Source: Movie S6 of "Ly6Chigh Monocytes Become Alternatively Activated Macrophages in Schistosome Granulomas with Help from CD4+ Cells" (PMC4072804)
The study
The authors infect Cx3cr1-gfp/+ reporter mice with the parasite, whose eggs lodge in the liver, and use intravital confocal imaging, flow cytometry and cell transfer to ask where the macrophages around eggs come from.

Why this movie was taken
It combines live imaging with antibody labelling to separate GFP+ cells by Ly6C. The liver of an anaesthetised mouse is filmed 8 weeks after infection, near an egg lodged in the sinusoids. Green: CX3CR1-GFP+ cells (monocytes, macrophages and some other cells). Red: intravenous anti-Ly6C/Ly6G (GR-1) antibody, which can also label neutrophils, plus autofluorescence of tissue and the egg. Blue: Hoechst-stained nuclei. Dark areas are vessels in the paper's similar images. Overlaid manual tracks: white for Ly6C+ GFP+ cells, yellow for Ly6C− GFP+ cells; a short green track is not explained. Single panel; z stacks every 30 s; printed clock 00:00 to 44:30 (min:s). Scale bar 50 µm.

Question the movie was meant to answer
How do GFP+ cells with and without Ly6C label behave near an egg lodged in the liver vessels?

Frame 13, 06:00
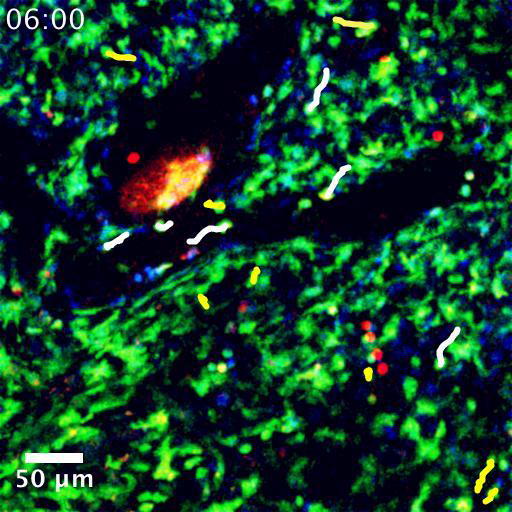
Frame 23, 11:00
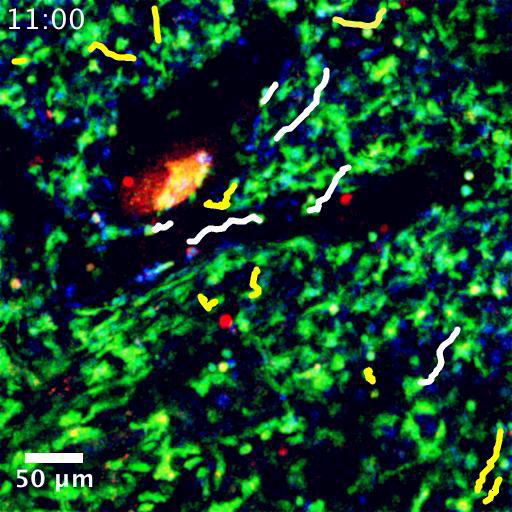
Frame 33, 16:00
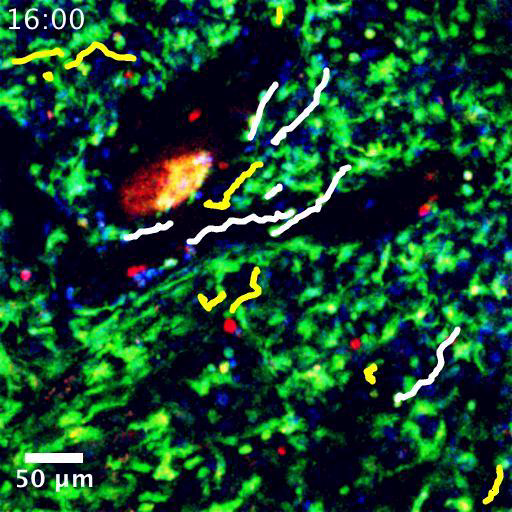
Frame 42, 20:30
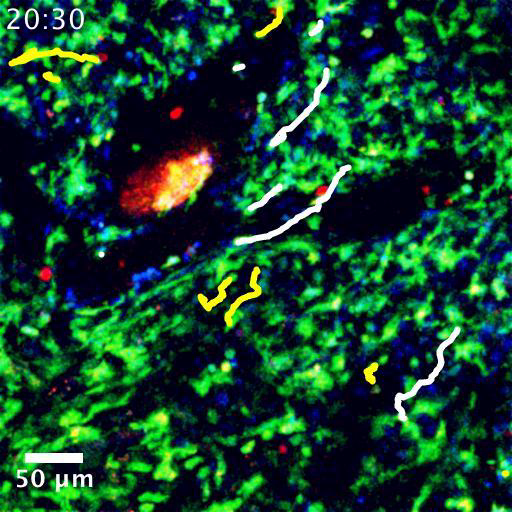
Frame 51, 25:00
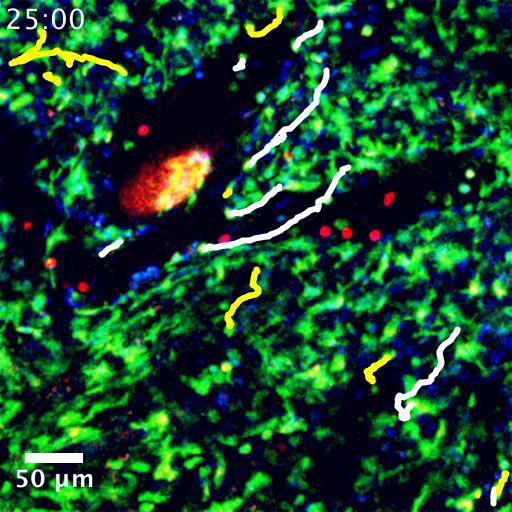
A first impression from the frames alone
A persistent GFP+ process on the egg marks the place where Ly6C+ cells later gather. Seen: a GFP+ process without visible GR-1 signal lengthens on the egg's lower surface from a faint sliver to about 20 µm by 28:00, while round tracked cells come and go. From about 35:30, several Ly6C+ cells meet at this part of the egg, not spread around its outline. Inference: an early macrophage or monocyte contact might act as an adhesion or chemokine focus that seeds later arrivals, a possible first step of a granuloma. A focal-plane shift or a vessel wall touching the egg there could explain both.

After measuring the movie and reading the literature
Immune-cell arm lengthens on egg; gathering unproven
In one movie, a thin arm of one immune cell lengthens against a parasite egg in a liver vessel, but of four labelled cells that later cross the gap only one clearly touches it, so nothing shows that the arm drew them there.

What cannot be tested comes first. There are no z stacks, so contact with the egg and slow axial movement cannot be settled; tracks and cells cover the process after about frame 73; and one egg with four arriving cells cannot test attraction.

An egg lies exposed in a liver vessel, and on its lower-right edge a sliver of GFP lengthens. Its median length goes from 6-8 µm in the first ten frames to about 20 µm by frames 56-60. Measured on a fixed axis, the lower tip advances about 10 µm from frames 13-18 to 55-60 while the upper end stays roughly put, using a half-maximum edge that allows for brightening. Its outer half has no visible GR-1, and the egg edge is stable. This favours true extension. Against it, the process also brightens, some other green margins grow and tissue decorrelates, and the upper lumen shrinks by about 10%. Creep could contribute.

The gathering is weaker. Four tracked Ly6C+ cells enter the gap between egg and wall from frame 56 on. One of the four clearly reaches the process, another is 16 µm from it at the nearest reading, and two stay about 25 µm or more away; the closest meeting of cells is 25-30 µm from the process, near another faint GFP sliver. At frame 1, three GFP+ cells already lay 14-37 µm away, before the process had grown. Cells were therefore using this gap beforehand. Distances are hand-read.

Two other exposed eggs, in S3 and S5, carry stationary GFP+ structures. The one S5 contact that I segmented changes little in area, so growth does not repeat there. By eye, crawling cells gather at existing contacts in 0 of 2 movies.

The best reading is one Ly6C- cell extending on one egg, with independent monocyte traffic through a narrow passage. A seeding role has only timing and one touching cell behind it.

The paper marks this process as Ly6C- in Fig 7B, describes processes on GFP+ cells touching eggs, and suggests early granuloma signals from Ly6Clow cells. It does not plot growth in the figures I opened. The nearest work, in zebrafish, already infers that macrophages on the egg recruit later ones. What remains new is a small kinetic detail from one cell; the larger idea is known and not tested here.

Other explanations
(1) Axial or tissue creep reveals an existing tilted process; cells independent: about 20%. For: brightening, other green margins growing, lumen shrinkage, decorrelation; a tilted process entering the volume would also show an advancing tip. Against: stable egg edge; right and lower wall signals do not show sustained growth. May add to true extension. Z stacks needed.
(2) The process attracts or holds Ly6C+ cells: about 6%. For: timing, and one cell reaches it at frames 69-76. Against: 1 of 4 only, remote meeting point, cells leave, prior presence, 0 of 2 other movies. The deciding test, ablation or many eggs, cannot be run.
(3) Egg products or vessel damage draw the cells without the process: about 3% as dominant cause; fits the paper's slower cells near exposed eggs; untested.
(4) Egg autofluorescence or channel bleed: below 1%; the process protrudes past the red egg edge.

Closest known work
Nearest: PMC7815046 (opened). In zebrafish larvae, macrophages contact the S. mansoni egg, form loose aggregates on one part of one followed egg by 3 days, and the authors infer that later macrophages are recruited to existing ones. Same idea; differs in host, extravascular site, days not minutes, no Ly6C classes. What is left as new: a roughly 25-minute lengthening of one Ly6C- GFP+ process on one intravascular mouse egg.
PMC4072804 (source, opened): same egg and process in Fig 7B; no growth measurement.
PMC7845976 (opened, passages): omega-1 drives initial and TNF later macrophage recruitment to eggs; no vessel contact.
PMC4140849 (opened, passages): Ly6Chi monocytes feed liver macrophages in infection; no live imaging in the passages read.
PMC3898614 (abstract only): retained Ly6Clow monocytes recruit neutrophils in kidney capillaries.
PMC8026186 (abstract only): nonclassical monocytes and alveolar macrophages lead to classical monocyte recruitment in lung transplants.

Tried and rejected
Automatic track-head extraction returned nothing, so centroids were read by hand. Egg registration on a box containing tracks gave a false drift to 4.6 px, replaced by the track-free half. Late GFP occupancy in the gap doubles, but overlay rises from 80 to 1406 px and the process is counted, so it is not used. A fixed-box rise at the S5 lower-left contact, 3335 to 6775, was first taken as enlargement; segmentation gives area only 90 to 103 px with length 11.9 to 16.3 µm as it splits, so I withdraw it as a repeat. Point colour readings on late cells were overlay-contaminated.

